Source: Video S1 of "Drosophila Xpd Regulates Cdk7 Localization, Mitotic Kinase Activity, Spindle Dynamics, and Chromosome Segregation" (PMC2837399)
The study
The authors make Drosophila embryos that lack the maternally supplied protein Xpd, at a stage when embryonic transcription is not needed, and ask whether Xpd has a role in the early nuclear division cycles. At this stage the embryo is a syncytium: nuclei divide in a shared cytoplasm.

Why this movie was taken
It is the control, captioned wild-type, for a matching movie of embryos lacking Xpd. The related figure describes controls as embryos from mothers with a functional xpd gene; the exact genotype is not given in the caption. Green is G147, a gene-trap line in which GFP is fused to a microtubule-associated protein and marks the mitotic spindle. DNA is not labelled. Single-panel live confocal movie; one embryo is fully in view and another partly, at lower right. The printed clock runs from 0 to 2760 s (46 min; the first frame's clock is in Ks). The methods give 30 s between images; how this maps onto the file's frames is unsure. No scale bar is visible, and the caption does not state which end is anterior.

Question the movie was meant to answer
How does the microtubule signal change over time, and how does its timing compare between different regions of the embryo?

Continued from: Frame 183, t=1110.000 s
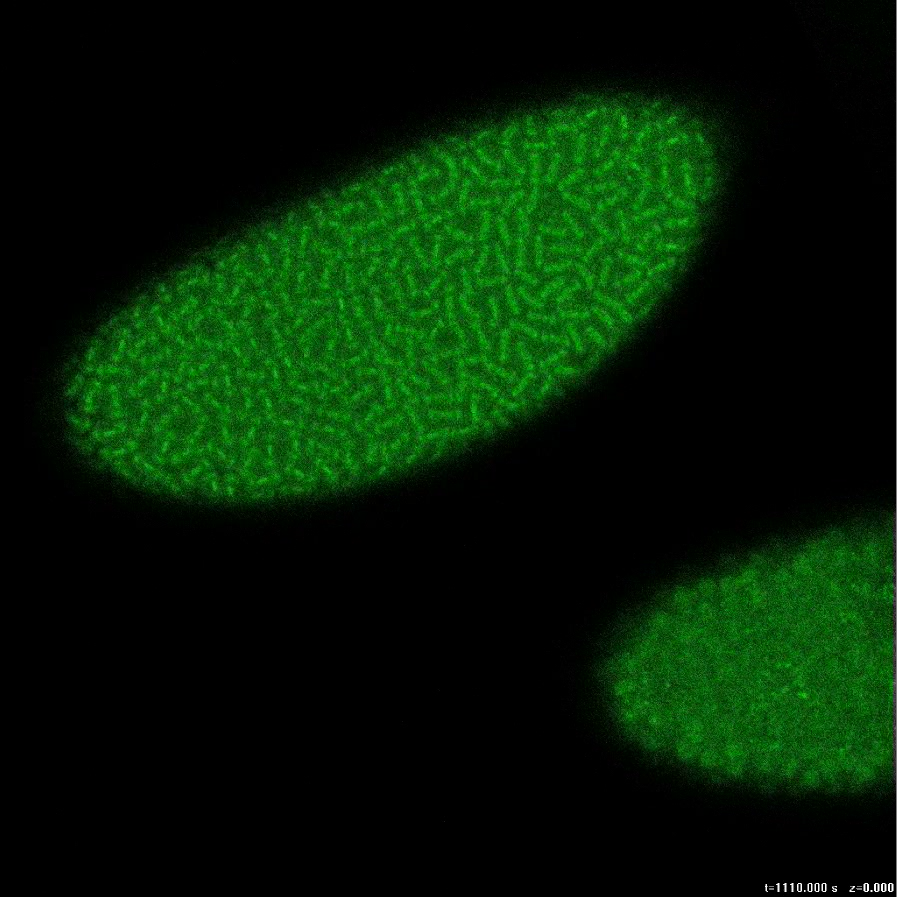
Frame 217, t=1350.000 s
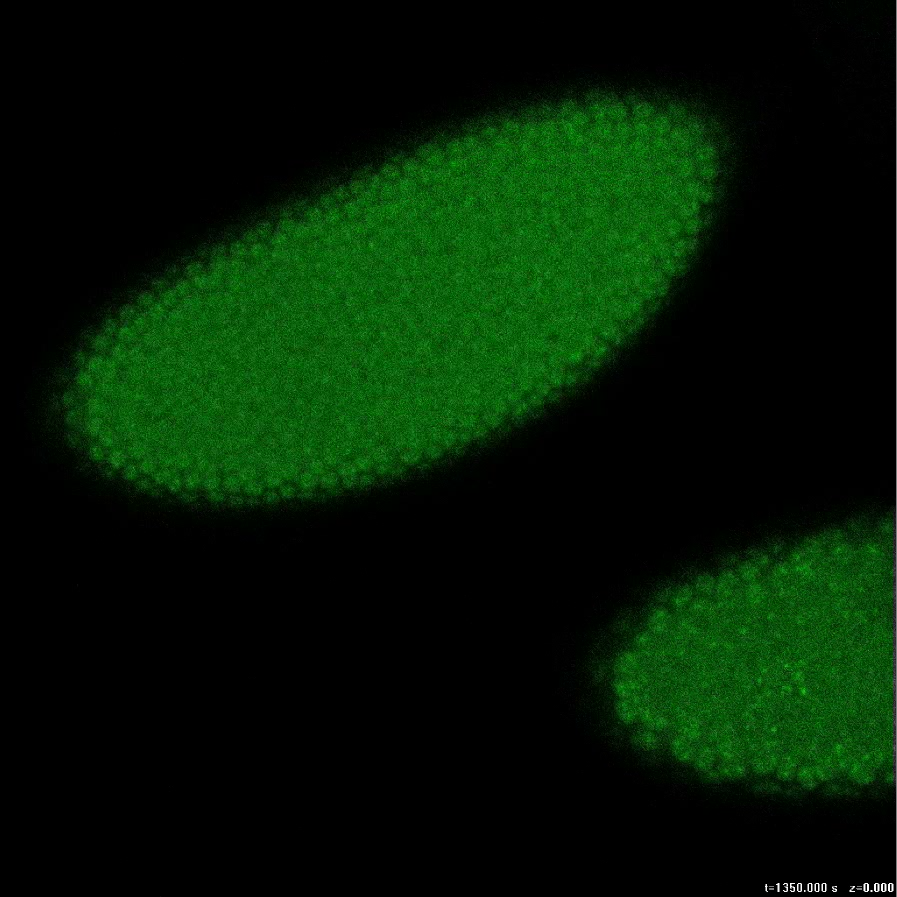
The complete embryo finishes its second mitotic exit and returns to interphase. The late region reaches telophase by 1170 s, when short midzone bars of G147 span the embryo. These fade first in the left half and last toward the right-hand end, with few left by 1230 s, so the regional delay again persists through exit. With Cdk1 activity probably low, bundled microtubules disassemble and centrosomes rebuild looser arrays. By 1350 s, G147 is almost even across the centre, while small, tightly packed buds outline the edge. The central domains may be poorly resolved partly because the focal plane lies at a different depth in the nuclear layer there.

The neighbouring embryo stays in interphase with sharper edge buds. These are larger than the complete embryo's, as expected if it is about one division behind. Its central group of bright points persists and becomes clearer, so midzone remnants cannot explain this group; free centrosomes again seem likelier, though unproven.

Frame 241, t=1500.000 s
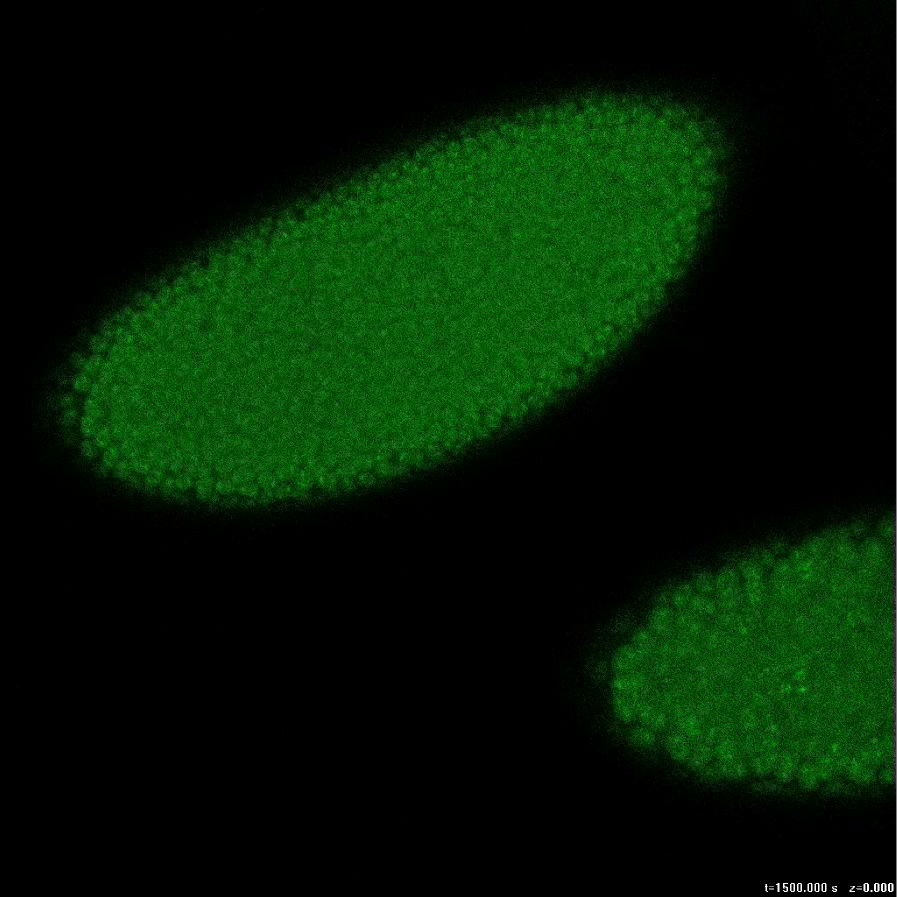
Both embryos stay in interphase, with no spindles or paired clusters forming, so Cdk1 activity is probably still below the level needed for mitotic entry. In the complete embryo, G147 gradually resolves into finer, better separated domains along the edge. Some there look like small rings around a dimmer core, probably interphase microtubules surrounding a nucleus that excludes the marker. The centre stays almost even, and no region clearly leads. This even texture does not mean the regional delay has gone, because G147 reports phase poorly between mitoses.

At the left-hand tip only, a few dim rounded buds stand outside the main row, separated from it by a dark gap. In other work, germline precursors bud off at the posterior pole at about this stage (PMC9812407), so these are probably pole cells and this end is probably posterior.

The neighbouring embryo's domains also become more distinct, extending inward from its edge, and its central bright points persist, though fewer stand out. It left telophase about eight and a half minutes ago; last time clusters returned about ten minutes after telophase, so no slowing can be read yet.

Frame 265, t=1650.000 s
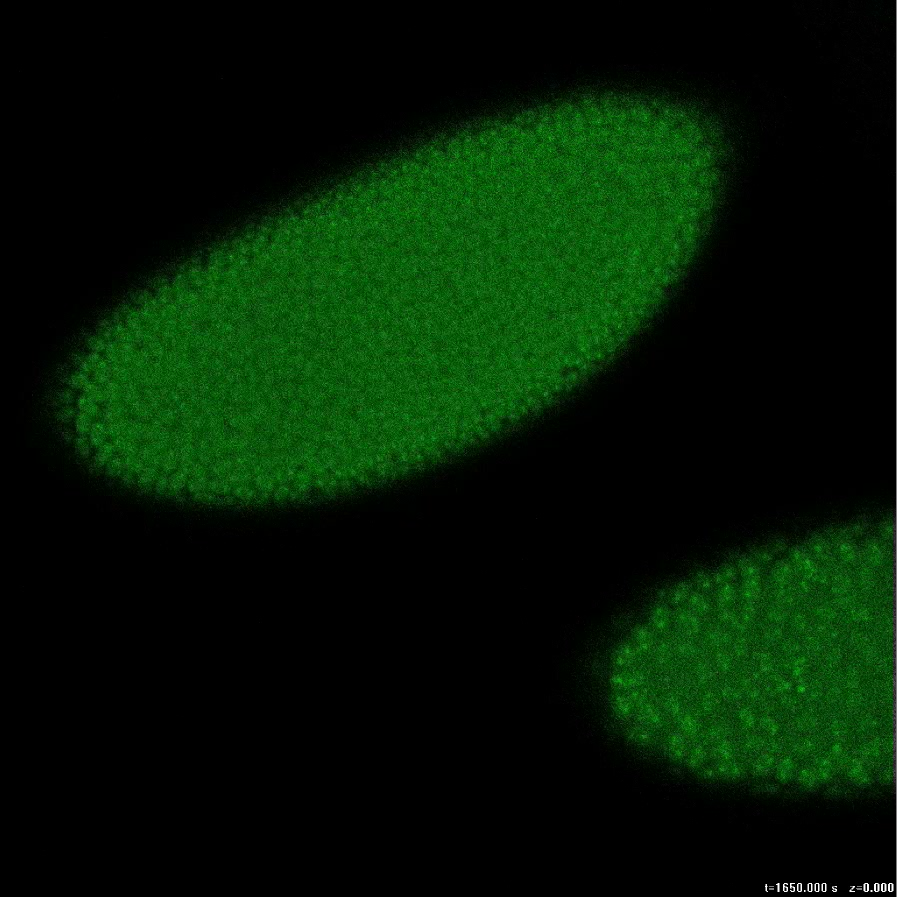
The neighbouring embryo is entering its next mitosis, while the complete embryo stays in interphase. In the neighbour, the soft G147 domains change little at first, then over the last minute or so contract into small bright clusters, some paired, as the cytoplasm between them dims. This again fits rising Cdk1 activity concentrating microtubules at separated centrosomes in late prophase; no spindles have formed. Clusters look sharpest near its visible pole and edges, which hints at a polar lead, though surface curvature could contribute.

It last reached this stage about seventeen and a half minutes ago, against between sixteen and seventeen minutes between its two previous telophases, so its cycle has lengthened only slightly.

In the complete embryo, the edge domains soften and the clefts between them become shallower, much as they did before its last mitosis. It has no clusters about ten minutes after anaphase, just when they appeared last time, so it is too early to say whether its interphase is lengthening.

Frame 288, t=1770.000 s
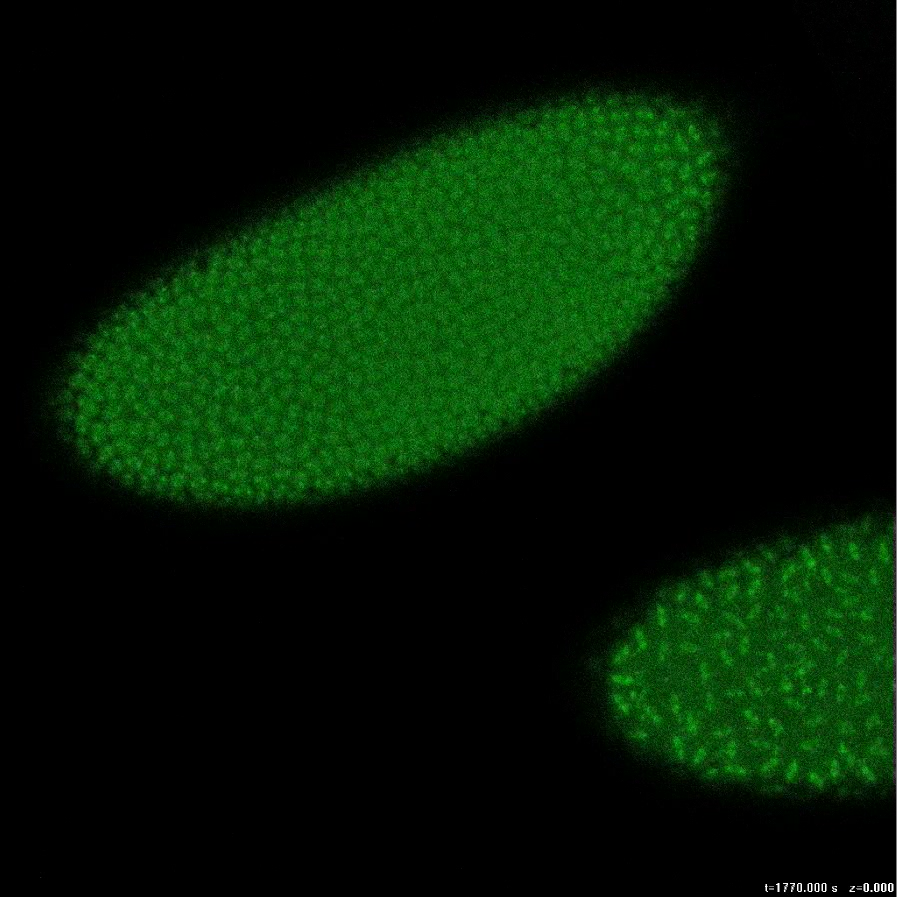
The complete embryo is entering its third mitosis as a wave, with the right-hand tip now clearly first. Its domains change little until about 1710 s, then tighten into compact G147 clusters. By 1770 s many nuclei at that tip have bright two-lobed bodies, probably forming spindles. The left half has smaller, paired clusters, and the region between the middle and the right-hand end remains most diffuse, so it lags again. In other work too, waves travel inward from near the poles and slow from one cycle to the next (PMC3813724); the full lag cannot be measured until the late region enters. Clusters return about 16 minutes after their last appearance, against 14 minutes between the two previous anaphases, supporting a lengthening cycle.

The neighbouring embryo assembles its spindles: clusters become short bipolar bodies mainly between 1680 and 1710 s, then sharpen and change more slowly, consistent with prometaphase settling into metaphase. None has separated into anaphase. Its punctate group persists without forming clear spindles of its own.

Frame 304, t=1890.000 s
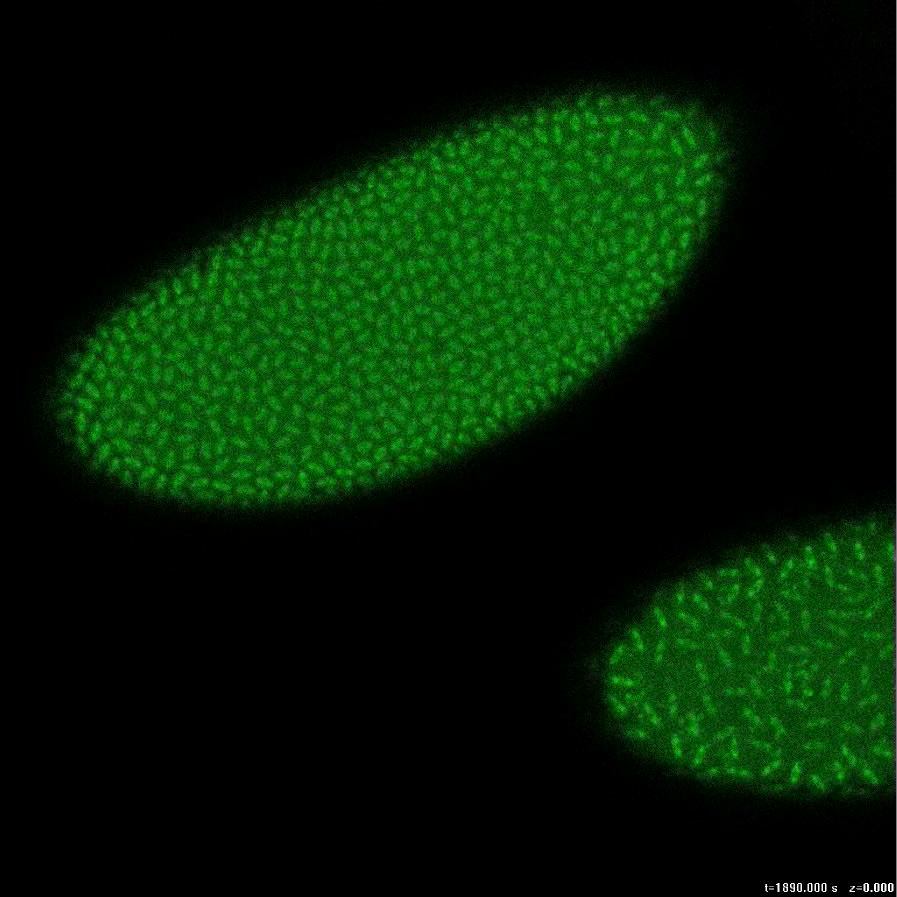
The complete embryo's nuclei now build spindles throughout, and the mitotic wave closes over the late region. G147 clusters tighten between the middle and the right-hand end by 1800 to 1830 s, become two-lobed bodies by about 1860 s, and are short spindles by 1890 s. Averaged over mitotic entry, the lag between the leading tip and this region is about 70 s, against about 55 s at the previous entry. That small increase fits waves that slow from cycle to cycle, as reported in other embryos (PMC3813724), but it is within what 30 s sampling can blur. Spindles at that tip are now longest and most tapered, probably in metaphase, while central ones remain stubbier, as in prometaphase. They are shorter and more crowded than the neighbour's, as expected after an extra division has packed more nuclei into the same cortex.

The neighbouring embryo's spindles lengthen and narrow gradually without visibly separating, consistent with metaphase approaching or just entering anaphase. Its central bright points persist among them.

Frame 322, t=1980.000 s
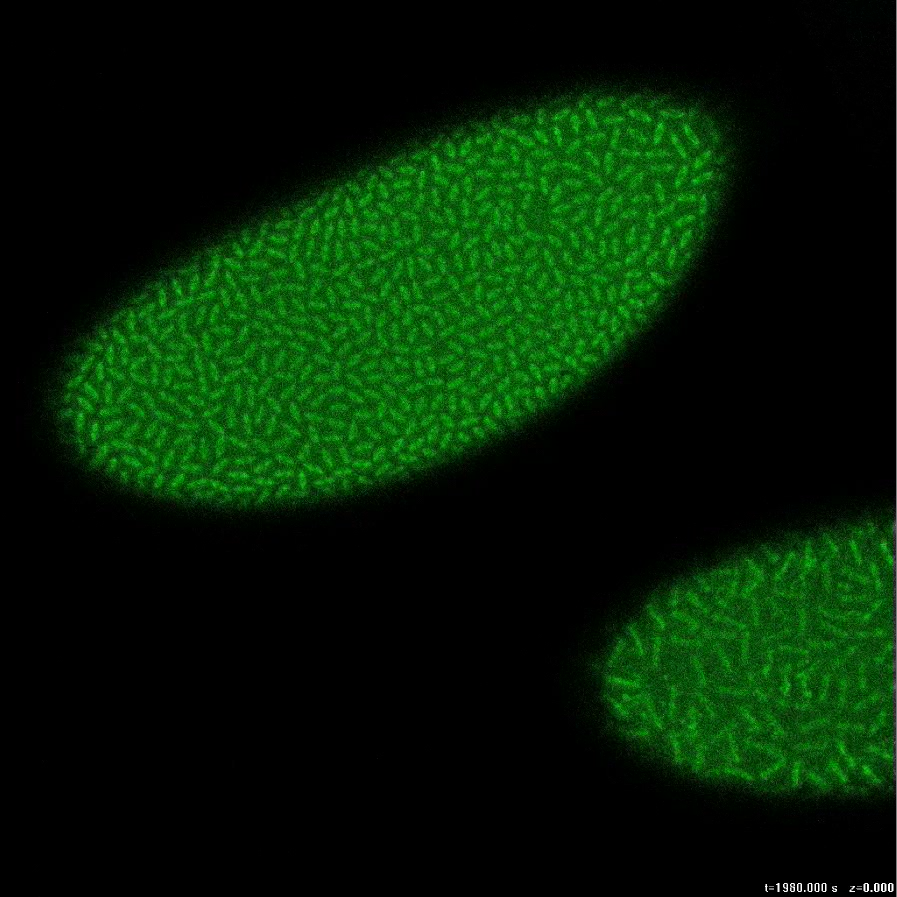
The complete embryo's nuclei finish building spindles and hold them in metaphase. G147's stubby bodies in the centre stretch into slender spindles, mostly by 1950 s, fitting prometaphase passing into metaphase. By 1980 s spindles at the right-hand tip and the left-hand end are longest, while those from the middle toward the right-hand end are about a fifth shorter, so that region still lags although all regions now hold bipolar spindles. No region has clear anaphase rods or midzone bars. Around 450 spindles now share the face that held about 236, and each is again roughly a quarter shorter, so spindles shrink as nuclei crowd together.

The neighbouring embryo's nuclei enter anaphase almost together: between about 1950 and 1980 s their compact, bright spindles become long, thin, dimmer rods. Falling Cdk1 activity probably allows midzone microtubules to slide apart, spreading G147 along a longer spindle. This comes about 18 minutes after its previous anaphase, supporting the slight lengthening of its cycle. In its central group, at least one point stays compact while an irregular, thicker body forms beside it, so the group does not behave like ordinary spindles.

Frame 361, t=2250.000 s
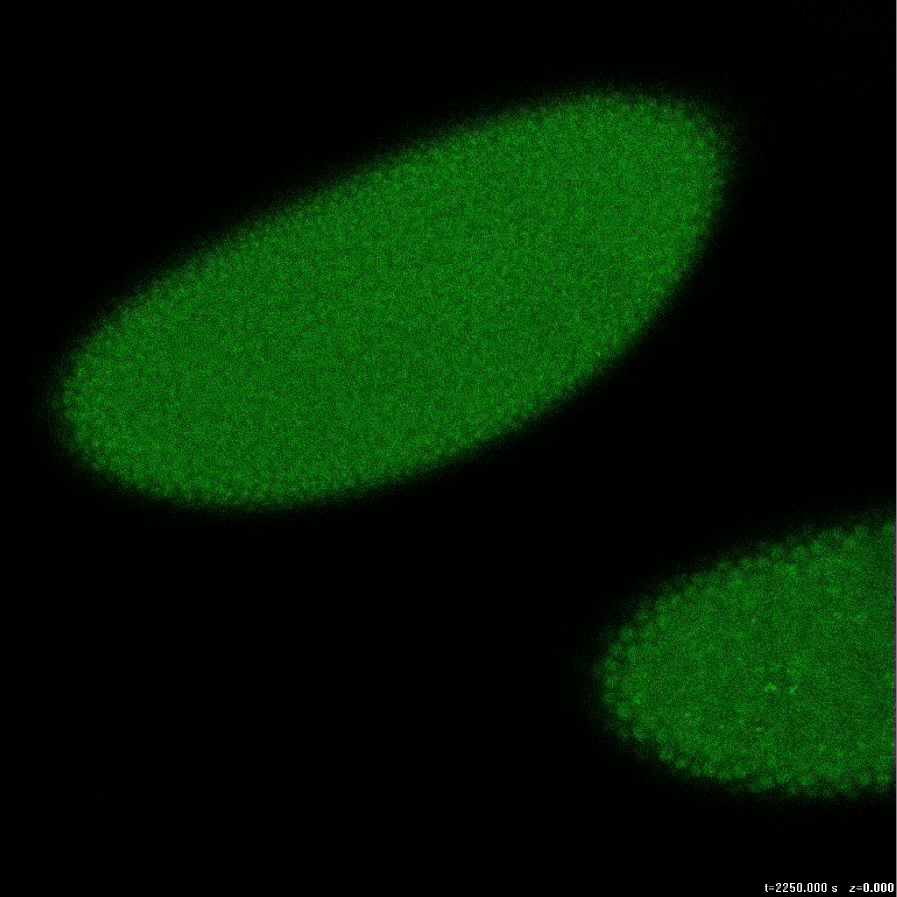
The complete embryo's nuclei finish their third mitosis and return to interphase, again as a wave. Spindles become anaphase rods, long and even in width, in the left half and at the right-hand tip by about 2040 s and almost everywhere by 2070 s. Near the right-hand end, especially along one flank, shorter, brighter spindles persist then and lose G147 later. Averaged over this exit, the lag is about 60 s. By 2160 s most spindles are reduced to faint midzone bars, lasting longest on that flank, and by 2250 s G147 is nearly even, probably as low Cdk1 activity lets bundles disassemble into loose arrays. This exit comes a little over 16 minutes after the last, against 14 before, so the cycle has lengthened. One small gap lacks a spindle; a nucleus may have sunk inward there.

The neighbouring embryo reaches telophase by 2040 s, then forms rounded interphase buds, smaller than before, as expected after another division. Its central points outlast the spindles again, still favouring free centrosomes.

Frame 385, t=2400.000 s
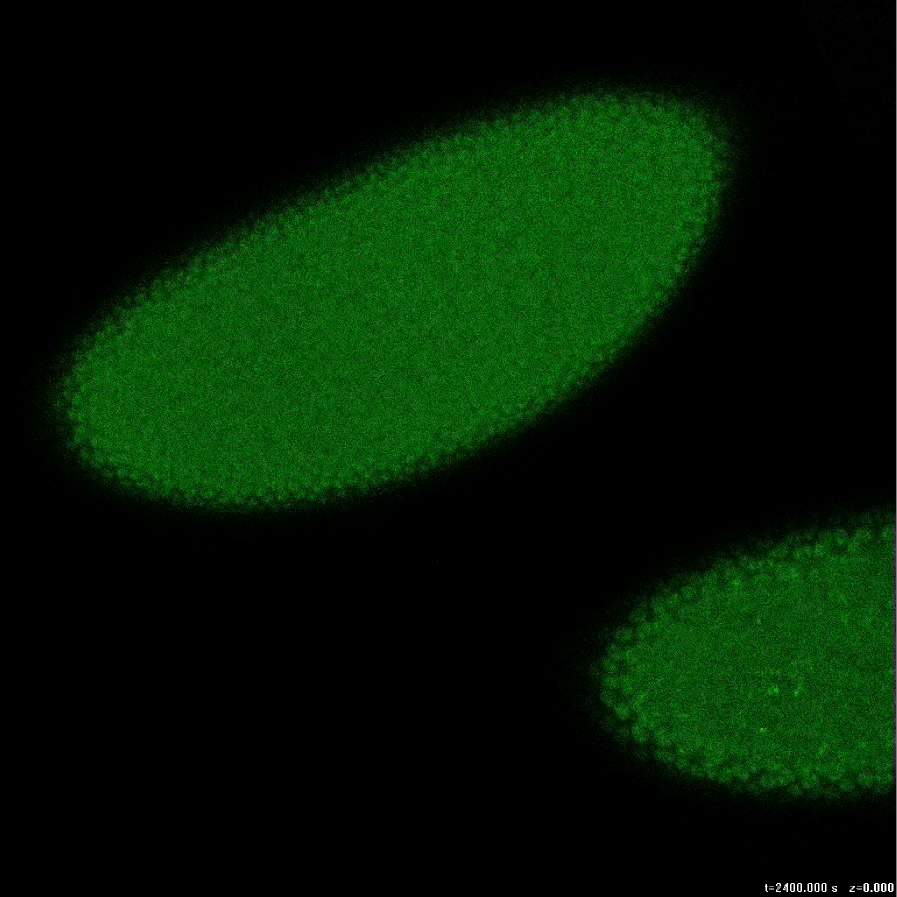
Both embryos stay in interphase, with no spindles or paired clusters, so Cdk1 activity is probably still below the level for mitotic entry. That is expected: the complete embryo's nuclei are only about five and a half minutes past anaphase and the neighbour's about seven, whereas clusters last returned after roughly eleven and a half to twelve and a half minutes.

The change is a slow reorganisation of microtubules around each nucleus. In the complete embryo, G147 gradually resolves at the edge into tiny, closely packed domains separated by dark clefts, while the centre stays nearly even and gives no readable phase difference. In the neighbour, larger edge domains become ring-like with dimmer cores, probably interphase arrays enclosing re-formed nuclei that exclude the marker.

The modest rise from about 14 to 16 minutes between the complete embryo's mitoses, and the spindle counts on its visible face of about 125, 236 and 450, suit cycles 11 and 12, so this is probably interphase 13. The neighbour's central bright points persist unchanged in kind, still consistent with free centrosomes.

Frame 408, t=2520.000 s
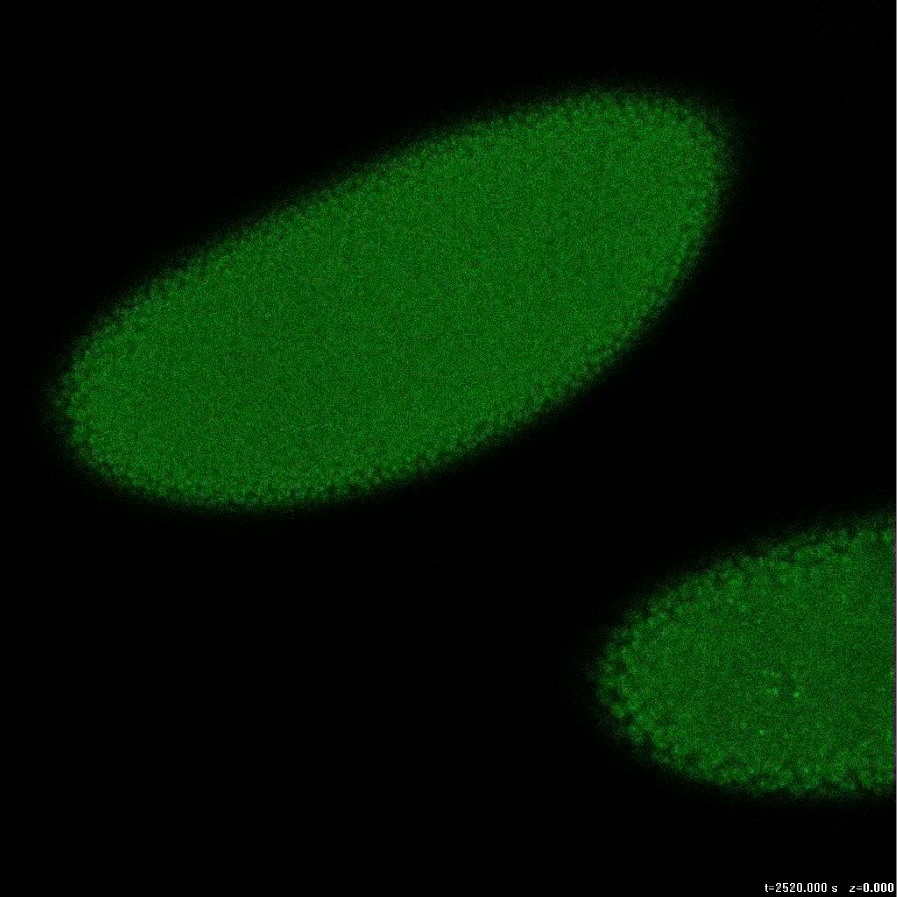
Both embryos remain in interphase, and neither shows paired clusters or spindles, so Cdk1 activity is probably still below the level for mitotic entry. This does not yet test whether the cycle is lengthening further: the complete embryo is about seven and a half minutes past anaphase and the neighbour about nine, while clusters last returned after roughly eleven and a half to twelve and a half minutes.

In the complete embryo, G147 stays nearly even across the centre, with small domains separated by clefts along the edge. Neither end, nor the region that lagged in each mitosis, can be told apart in phase, because loose interphase arrays look alike whatever the clock reads.

In the neighbour, the edge domains lose some of their ring-like look and become more solid, perhaps as microtubules rearrange around separating centrosomes; a similar softening came before earlier mitoses. The change is slight, so this is a guess. Its central bright points persist, somewhat fainter.

